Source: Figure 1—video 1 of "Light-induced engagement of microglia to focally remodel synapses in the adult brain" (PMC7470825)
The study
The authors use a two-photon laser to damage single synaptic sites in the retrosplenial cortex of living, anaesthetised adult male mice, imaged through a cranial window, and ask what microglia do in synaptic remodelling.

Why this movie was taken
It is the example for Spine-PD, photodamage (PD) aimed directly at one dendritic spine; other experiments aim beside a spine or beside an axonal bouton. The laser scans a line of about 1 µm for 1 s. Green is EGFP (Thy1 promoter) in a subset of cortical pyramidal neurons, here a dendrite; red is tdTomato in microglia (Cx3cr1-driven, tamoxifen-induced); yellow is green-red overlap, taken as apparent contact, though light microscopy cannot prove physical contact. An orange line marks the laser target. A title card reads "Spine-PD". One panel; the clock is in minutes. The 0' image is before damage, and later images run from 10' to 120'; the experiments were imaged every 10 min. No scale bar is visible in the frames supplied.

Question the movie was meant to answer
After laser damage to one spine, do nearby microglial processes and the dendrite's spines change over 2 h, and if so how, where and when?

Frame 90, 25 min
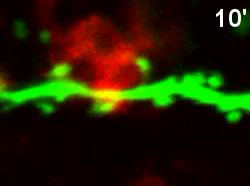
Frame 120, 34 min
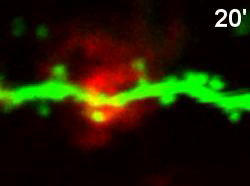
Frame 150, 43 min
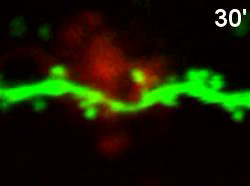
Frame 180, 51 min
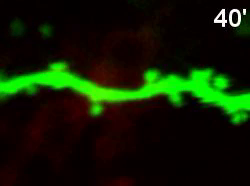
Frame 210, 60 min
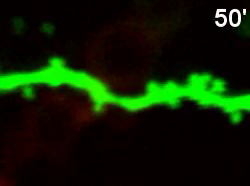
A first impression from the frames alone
A rounded unlabelled space, ringed by microglia, persists and seems to widen as the dendrite sags. Seen: rounded dim areas lie in the tdTomato mass at 10' and 20'. A clear ring roughly 2 µm across sits in the bend at 40', and a wider, fainter one at 50' and perhaps 60'. The shaft curves around it and sags again while it widens. Inference: candidates are a swollen bouton or astrocyte process being walled off, a forming phagocytic cup, or a laser-made fluid pocket or bubble. It is unclear whether the 10' areas and the later ring are the same object. If they are, microglia may be sheathing a swelling that itself deforms the dendrite.

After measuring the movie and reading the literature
Round dark gap outlined by microglia beside dendrite
In one movie, at 40 to 60 minutes after a laser hit one spine, a faint microglial ring outlines a round unlabelled space about 2–3.5 µm wide in the dendrite's bend; what fills it, and whether it bends the dendrite, was not tested.

What fills the space, and what bends the dendrite, could not be tested: there is no label for the contents and no z-stack. What follows concerns one ring in one movie, at three of 13 time points.

After one spine was hit, microglial processes filled the target area by 10' and thinned by 40'. In the thinning red signal there is a round dim space on the target side of the shaft. It needs brightening, but its rim can be followed on 24/24, 24/24 and 23/24 radii at 40', 50' and 60'. Inner diameter grows from about 2.2 to 3.4 µm, using the scale bar in Fig. 1C1. The brightest part of the rim moves outward only from 40' to 50'; then the rim thins and fades. So "widens" is partly right, and persistence from 10' is not shown, because earlier dim areas lie elsewhere.

The dendrite bends away from the target by up to about 1.3 µm, and recovers by 90'–100'. At the three ring times, bend and outer ring radius rise and fall together, which favours a pushing swelling. Against it, the bend is as large at 30' with no visible ring, and stays at 70'–80' after the rim fades. A ring hidden by bright signal at 30', or lost with its dye at 70', cannot be excluded. Smaller rises in bend also occur in the four other movies traced, including the one without microglia.

Other evidence weakens the idea of one special object. A second ring lies below-left of the shaft at 50'. One of four other movies with microglia has a lasting partly ringed gap, off-target. A ring detector gives equal or higher scores to ordinary gaps elsewhere, and at 60' the target ring only ties with another site.

The simplest account is that spreading microglia outline unlabelled tissue elements, such as a dendrite, astrocyte process or small vessel seen end-on. This is inference. A sheathed swelling remains possible; a phagocytic cup is less so, since the cup illustrated in spinal slices lasted about four minutes.

The paper measures contact, turnover and filopodia. The parts read do not mention rings or shaft bending, and Fig. 1 omits the 40'–60' images. Convergence on laser lesions and phagocytic cups are known. What is left is a modest, real feature in one movie, with cause unknown. Checking in the z-stacks whether the hole is a column or a closed shell would be the cheapest useful test.

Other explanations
1. Swelling or fluid pocket sheathed by microglia that pushes the shaft (about 25%). For: bend is away from the target, reversible, and follows outer ring radius at 3 of 3 ring times. Against: the bend is equally strong at 30' with no visible ring (one could be hidden in the bright mass); a second ring lies off-target; direction of cause is untested, and pulling or tissue recoil would look the same. The bend measure also rises in the other four movies traced: depleted 3.0 to at most 10.7 px, video 2 −3.1 to 1.5, video 5 9.2 to 13.5, video 4 −6.4 to 4.2 (the 0' trace there is pulled by the target spine). The largest rise is in the main movie, the one with the ring, but smaller bends occur without one and, in the depleted movie, without visible microglia.

2. Phagocytic cup or large phagosome (about 10%). For: round and microglia-lined. Against: lasts at least 20 min; no green cargo visible; the cup illustrated in PMC7250868 formed and retracted in about 4 min.

3. Chance overlap of processes, focus, compression or display artefact (about 10%). For: faint rim, three images, drift, detector not specific, and the red image differs between Fig. 1C1 and the movie at 10' and 30', suggesting different slices or processing. Against: near-complete rim at nearly the same place three times.

A laser gas bubble that first clears and grows at 40'–60' is unlikely (inference; counted in rival 1).

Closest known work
Nearest opened: PMC7250868, two-photon imaging of spinal slices in which microglial processes form claw-like phagocytic cups after nerve injury. Same: cup shapes made by microglial processes after neuronal injury. Differs: days after axotomy, ex vivo, brief cups, no dendrite bending.

PMC4424843 (opened): focal two-photon laser injury in cortex; bulbous endings spread toward the injury, a 10–15 µm bright autofluorescent sphere. Same: laser-drawn convergence. Differs: larger, bright lesion; no small dark ringed space in the passages read.

Abstracts only, not opened: PMC4553390 (zebrafish microglia engulf laser-killed neurons), PMC4647842 (processes isolate injury sites), PMC6513965 (photodamage-directed motility). Recalled, not tested: 2005 in vivo papers describing spherical inclusions near laser lesions.

Left as new: only the small ringed dark space beside a reversibly bent dendrite, in one movie.

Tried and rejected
First ring search stopped after 0' and 10'. Shaft tracing by opening and by columns jumped to spines or failed; replaced by a minimum-cost path with local shoulders, which can still be pulled by a large spine (video 4 at 0'). The ring detector also scores ordinary gaps highly, and its output was cut off before videos 5 and the depleted movie, which were judged by eye. One fiducial was lost from 50' when the tracker caught the dendrite. Treating 10'–20' dim areas as the same object was rejected as unproven. My earlier statement that the ring is clearest at 40' and that bend and ring size do not track was wrong: contrast is highest at 50', and outer radius does track bend over the three ring times.

